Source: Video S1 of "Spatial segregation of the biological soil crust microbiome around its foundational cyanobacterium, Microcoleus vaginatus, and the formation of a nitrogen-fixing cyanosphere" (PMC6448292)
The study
Biological soil crusts are microbial communities on the surface of arid soils. The authors study crusts from two deserts (Chihuahuan and Great Basin) dominated by Microcoleus vaginatus, a filamentous cyanobacterium whose filaments are held in bundles by an exopolysaccharide sheath. They compare the bacteria attached to single bundles with those of the whole crust, by 16S rRNA gene sequencing and qPCR.

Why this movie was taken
It documents the manual isolation of bundles under a dissection microscope. According to the methods, dry-stored crust was wetted for 24 h, and bundles were picked with forceps and then washed in sterile water. No stain or fluorescent marker is mentioned; colours appear natural. There is a single view, with a lab title card at the start and the label "FGP" at upper left. Which desert the crust came from, the scale, the frame interval and whether playback is real time are not given.

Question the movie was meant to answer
How are the bundles arranged in the wetted crust, and what happens to them and the surrounding soil when they are handled?

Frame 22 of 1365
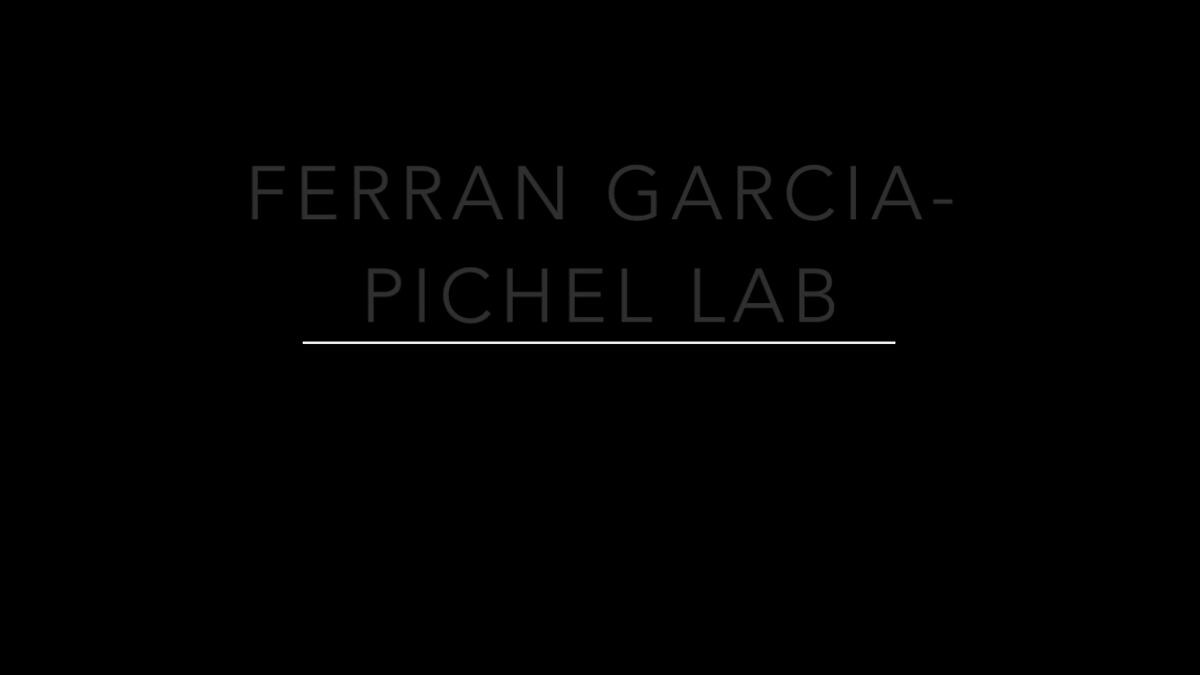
The system is a biological soil crust, in which Microcoleus vaginatus builds the framework. Each filament is a chain of photosynthetic cells, and many filaments lie side by side inside a shared exopolysaccharide sheath, forming a rope-like bundle. In other work on desert crusts, these bundles thread between mineral grains and bind loose soil against erosion. The cells sit dormant when dry; on wetting, the sheath takes up water and swells, photosynthesis and respiration resume, and filaments can glide toward the surface. M. vaginatus is not known to fix nitrogen, so it probably depends on neighbouring bacteria for it, while its exudates and sheath offer them carbon and a surface to live on. That makes the bundle a plausible habitat of its own, the "cyanosphere" that sequencing and qPCR can compare with whole crust.

Pulling bundles out with forceps also works as a rough mechanical test: whether they come away as intact cords, and whether grains cling to them or fall free, will show how firmly sheath and soil are joined.

No organism is visible yet, only the lab's title card, so the crust's present state can't be read. From the methods, it should have been wet for about 24 hours, long enough for the sheaths to be hydrated and the cells probably active.

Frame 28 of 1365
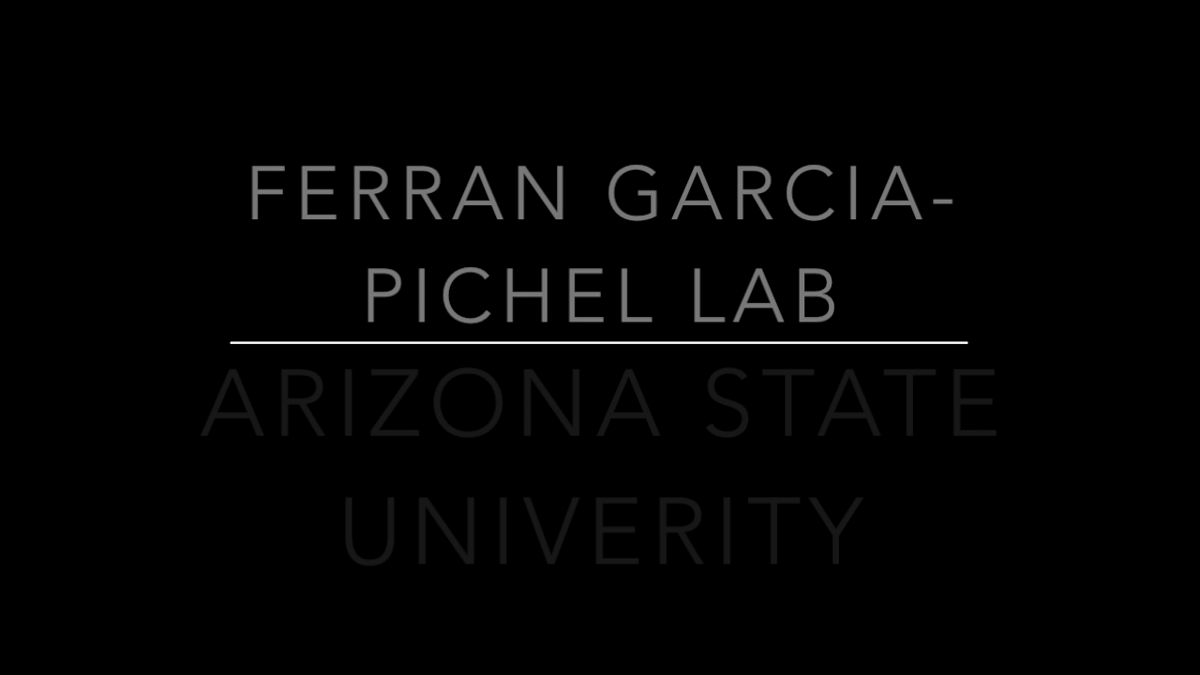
The crust and its Microcoleus bundles are still out of view: only the title card has changed, now adding the lab's university, so these frames say nothing yet about how the bundles lie or how tightly they hold soil.

When the crust appears, its first undisturbed view will matter most, because it is the only record of the bundles' natural arrangement before forceps pull on them. If bundles form a continuous mesh through the grains, tugging one should drag neighbours and soil along with it; if they lie as separate cords, one should slide free alone. That difference also bears on the sequencing, since grains that stay stuck to a picked bundle probably carry soil bacteria into the sample, which is presumably one reason the authors washed the bundles in sterile water.

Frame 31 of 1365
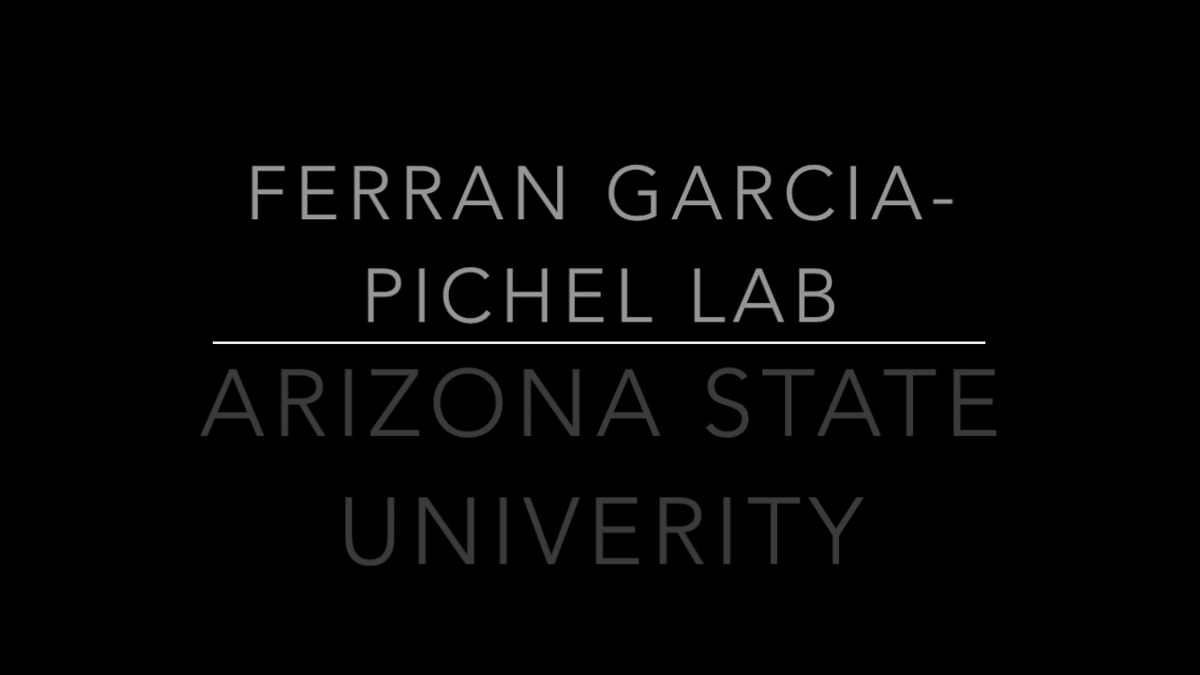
The crust and its Microcoleus bundles are still not in view; only the title card has grown brighter, so this interval adds no evidence about bundle arrangement or how the soil responds to handling.

With no stain mentioned, bundles will have to be recognised by their own pigments. Cyanobacterial filaments carry chlorophyll and phycobiliproteins, so packed filaments should absorb light strongly and stand out from mineral grains, while the hydrated polysaccharide sheath is probably nearly transparent. The sheath may therefore show itself mainly through what it does, such as holding filaments together or carrying grains along when a bundle is pulled. The attached bacteria are too small to resolve at dissection-microscope magnification, so the movie can show the habitat being sampled but not its residents, which is the part left to sequencing and qPCR.

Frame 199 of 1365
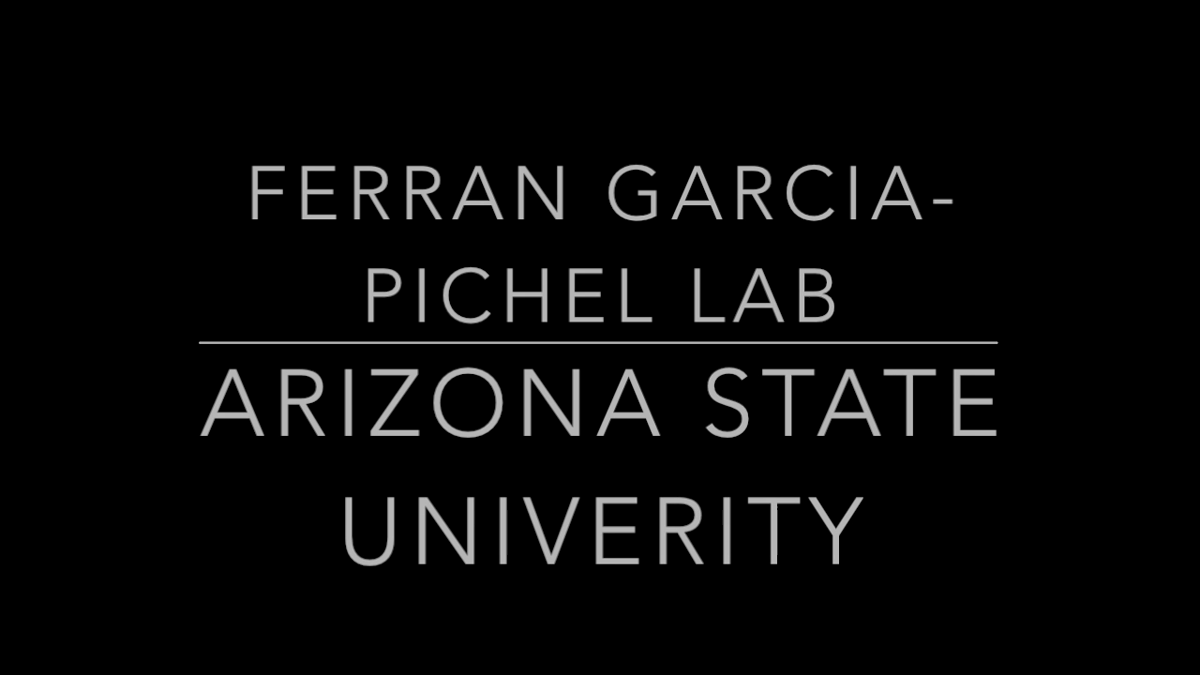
The crust and its Microcoleus bundles remain out of view: the title card reached full brightness and is now fading, so this interval adds nothing about how bundles lie in the soil or respond to handling.

Once the crust appears, two kinds of movement will need separating. Related filamentous cyanobacteria glide at roughly micrometres per second, by processes inside and around their own cells, whereas forceps can shift a whole bundle many times faster. Any abrupt displacement that follows the tool will therefore reflect the mechanics of sheath and soil, not the cells' motility. Gliding would be a slow, independent creep of filaments, and is probably too subtle to pick out here, particularly with no scale or frame interval given. A lack of visible gliding would not mean the cells are still dormant.

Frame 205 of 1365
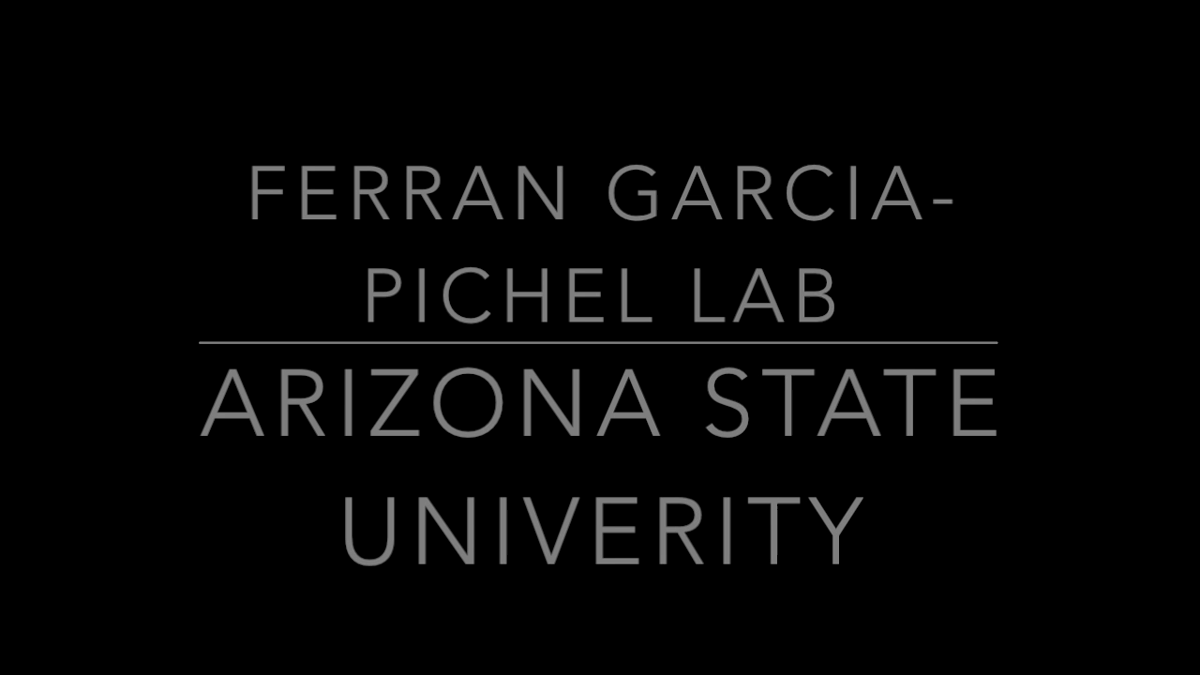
The Microcoleus bundles and their soil are still not in view; the lab's title card is only fading further, so the interval says nothing about the living crust.

The handling to come will test the crust in its wet state only. Exopolysaccharides generally stiffen as they dry and become a soft, flexible gel when they take up water, so a hydrated sheath should bend and slip where a dry one might crack. Water also changes the soil, because thin films between grains pull them together by capillarity, while flooded pores lose that pull. If grains stay together as a bundle is tugged, water films could therefore be helping the sheath hold them, and cohesion alone would not prove biological binding. Grains that travel with a bundle once it is lifted clear would be stronger, though not conclusive, evidence that they stick to its sheath.

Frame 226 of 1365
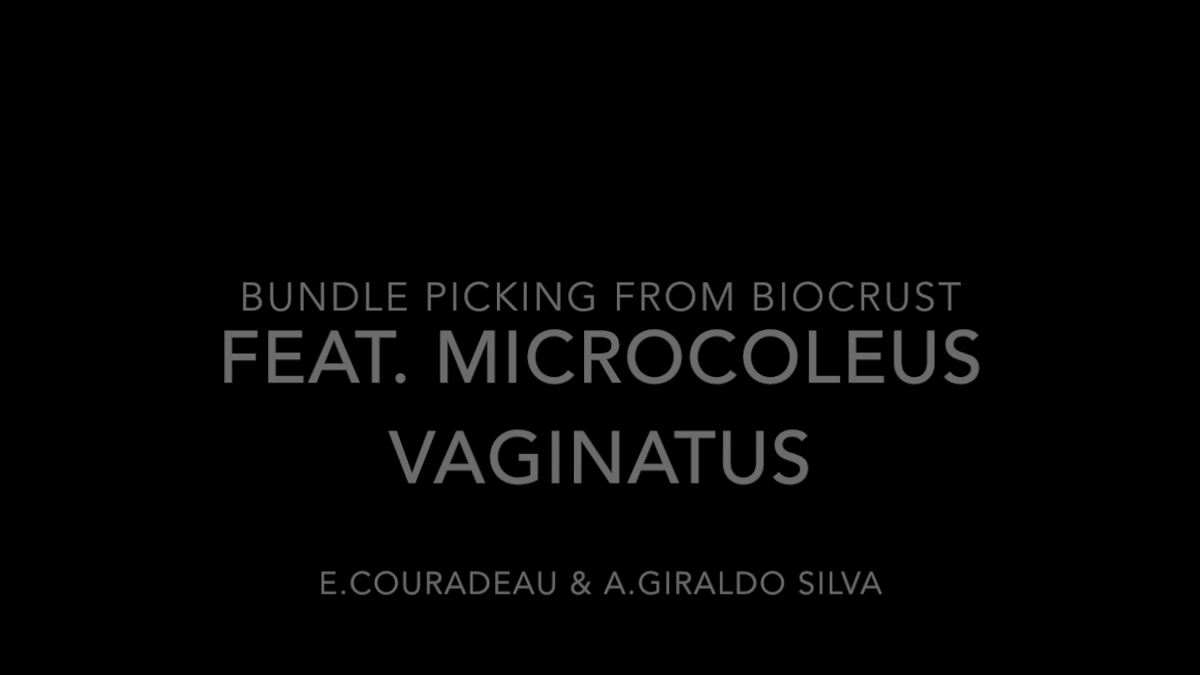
The Microcoleus bundles are still out of view, but a second title card now names the procedure, bundle picking from biocrust, and the organism, Microcoleus vaginatus. It adds no evidence about how the bundles lie or how the soil responds.

The species name is the authors' identification, and the movie alone probably can't confirm it. M. vaginatus is recognised by features of its individual cells and filament tips, which need a compound microscope. In other desert crusts, different cyanobacteria, including M. steenstrupii, also grow as filaments and can form sheathed bundles. Picking therefore selects first for a growth habit: filaments gathered into a cord large and strong enough for forceps to grip. Cyanobacteria living as single filaments or scattered cells would mostly be left behind, and sequencing the picked bundles can check which species was actually taken.

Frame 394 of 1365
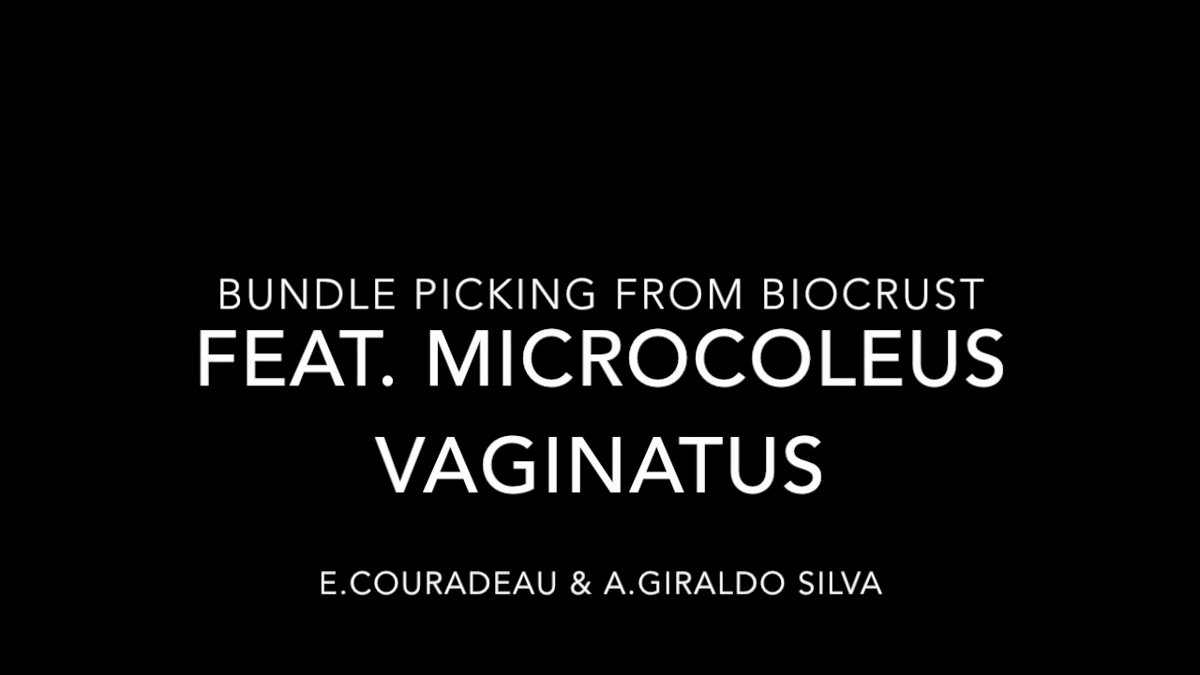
The Microcoleus bundles are still out of view: the second title card has only reached full brightness, so this interval shows nothing about the crust or its handling.

One earlier point needs tightening: the first view will show bundles undisturbed by forceps, but not necessarily as they lay in the dry crust. In other work, M. vaginatus filaments glide out of their sheaths when the soil is wetted and retreat as it dries, leaving empty sheath behind. After the 24 hours of wetting given in the methods, some filaments may therefore have moved, and swelling sheaths may have shifted grains. The attached bacteria probably resume activity too, and some could divide in that time. A picked bundle would then represent the community of a rewetted crust, which may differ somewhat from the one that sat through dry storage.

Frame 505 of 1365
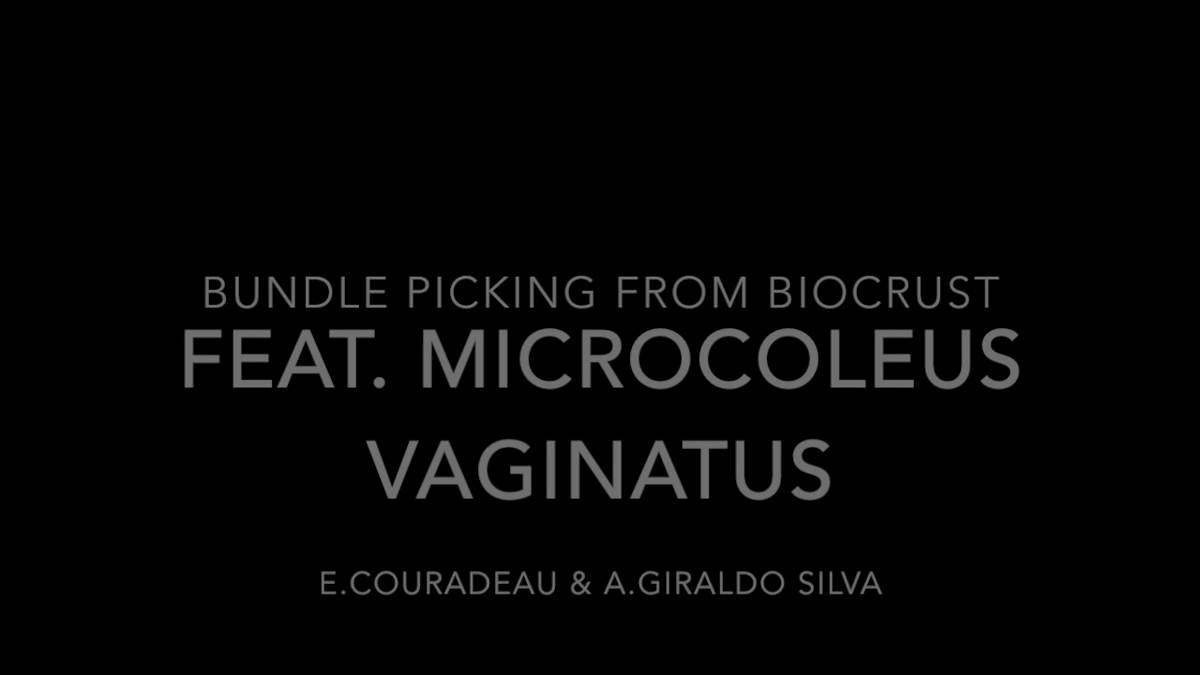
The Microcoleus bundles and their soil are still out of view: the second title card held at full brightness and is now fading, so this interval shows nothing about bundle arrangement or the response to handling.

One thing to watch for is how a bundle fails under the forceps. A shared sheath should spread the pull across many filaments, so a well-joined bundle would probably stretch, bend or slide as one cord. If the hydrated gel is weak, filaments could instead slip past one another and the bundle would fray or break. That matters for the sampling too: bacteria embedded in the sheath should probably stay with an intact bundle through washing, whereas those sitting loosely on its surface could be lost.

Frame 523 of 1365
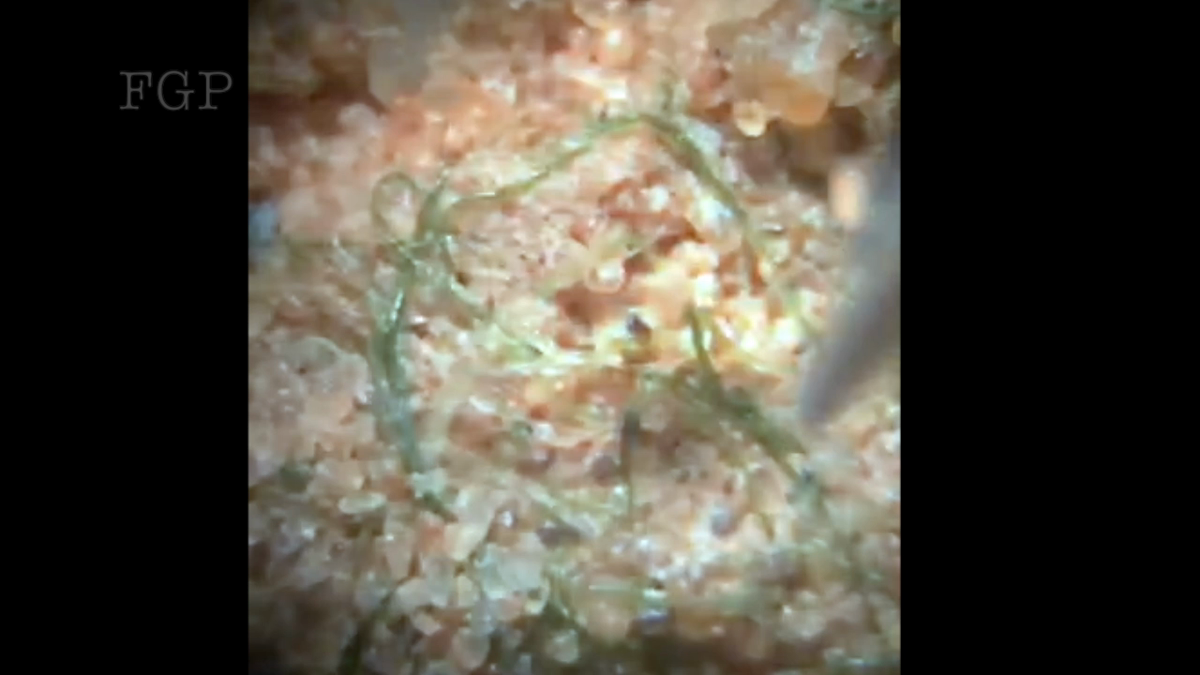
Microcoleus has built a loose network of cords through the wetted crust: pigmented bundles curve over the mineral surface, and several disappear among the grains, so what shows is probably only part of each one. Individual bundles span many grains, which would let them tie together particles that do not touch. The network is uneven: thick cords split or meet thinner strands, and one strand curls into a small loop, as expected of a flexible, hydrated sheath. Whether strands are truly joined or merely cross can't be told yet.

The dense pigment suggests the filaments have kept their photosynthetic machinery, and lying at the surface would give them light, though neither proves they are active. The transparent sheath can't be separated from the wet shine.

The forceps tip is already near a thick bundle, so I should correct my earlier expectation: this first view may not be undisturbed. No pull or grain movement can be judged from this single view.

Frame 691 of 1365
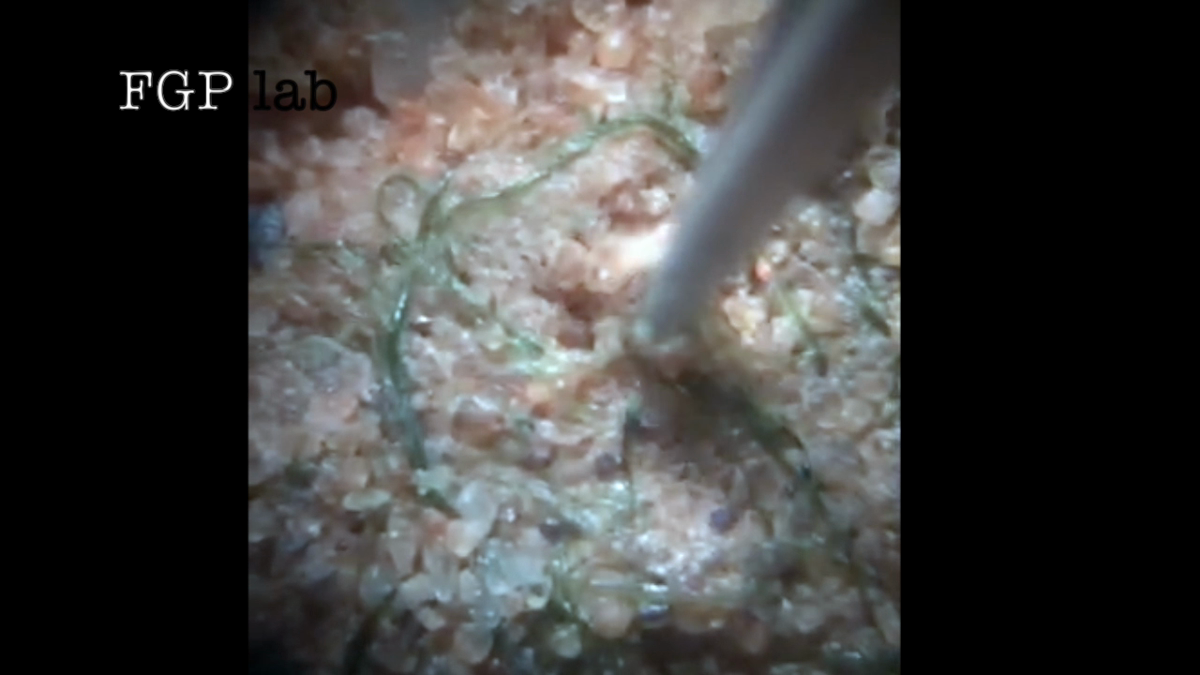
The Microcoleus bundle under the forceps is beginning to yield, and the first grains are giving way beside it. As the tip reaches the bundle's upper end, grains and a pale, faintly pigmented strand next to it shift. That uncovers more of a hollow crossed by a fine pale thread, which was already faintly visible in the opening view. Forceps pressure therefore widens the gap, but it did not create the thread, which probably already bridged the grains.

The tip then presses down to a neighbouring upright strand and comes back. There the bundle's upper end has lost its earlier outline, and blurred material with grains sits just below the tip, over a dark patch. This probably means bundle and soil are being raised together out of focus, though the tool's shadow could account for part of it, and a firm grip can't be confirmed.

The large arching cord, the small loop and the cord beyond it keep their places. Little force is therefore reaching them so far, either because the cords are not firmly linked to this bundle or because slack, soft sheath and surrounding grains absorb the pull. The lower part of the handled bundle also still lies in the soil, so its strength and hold on grains remain largely untested.

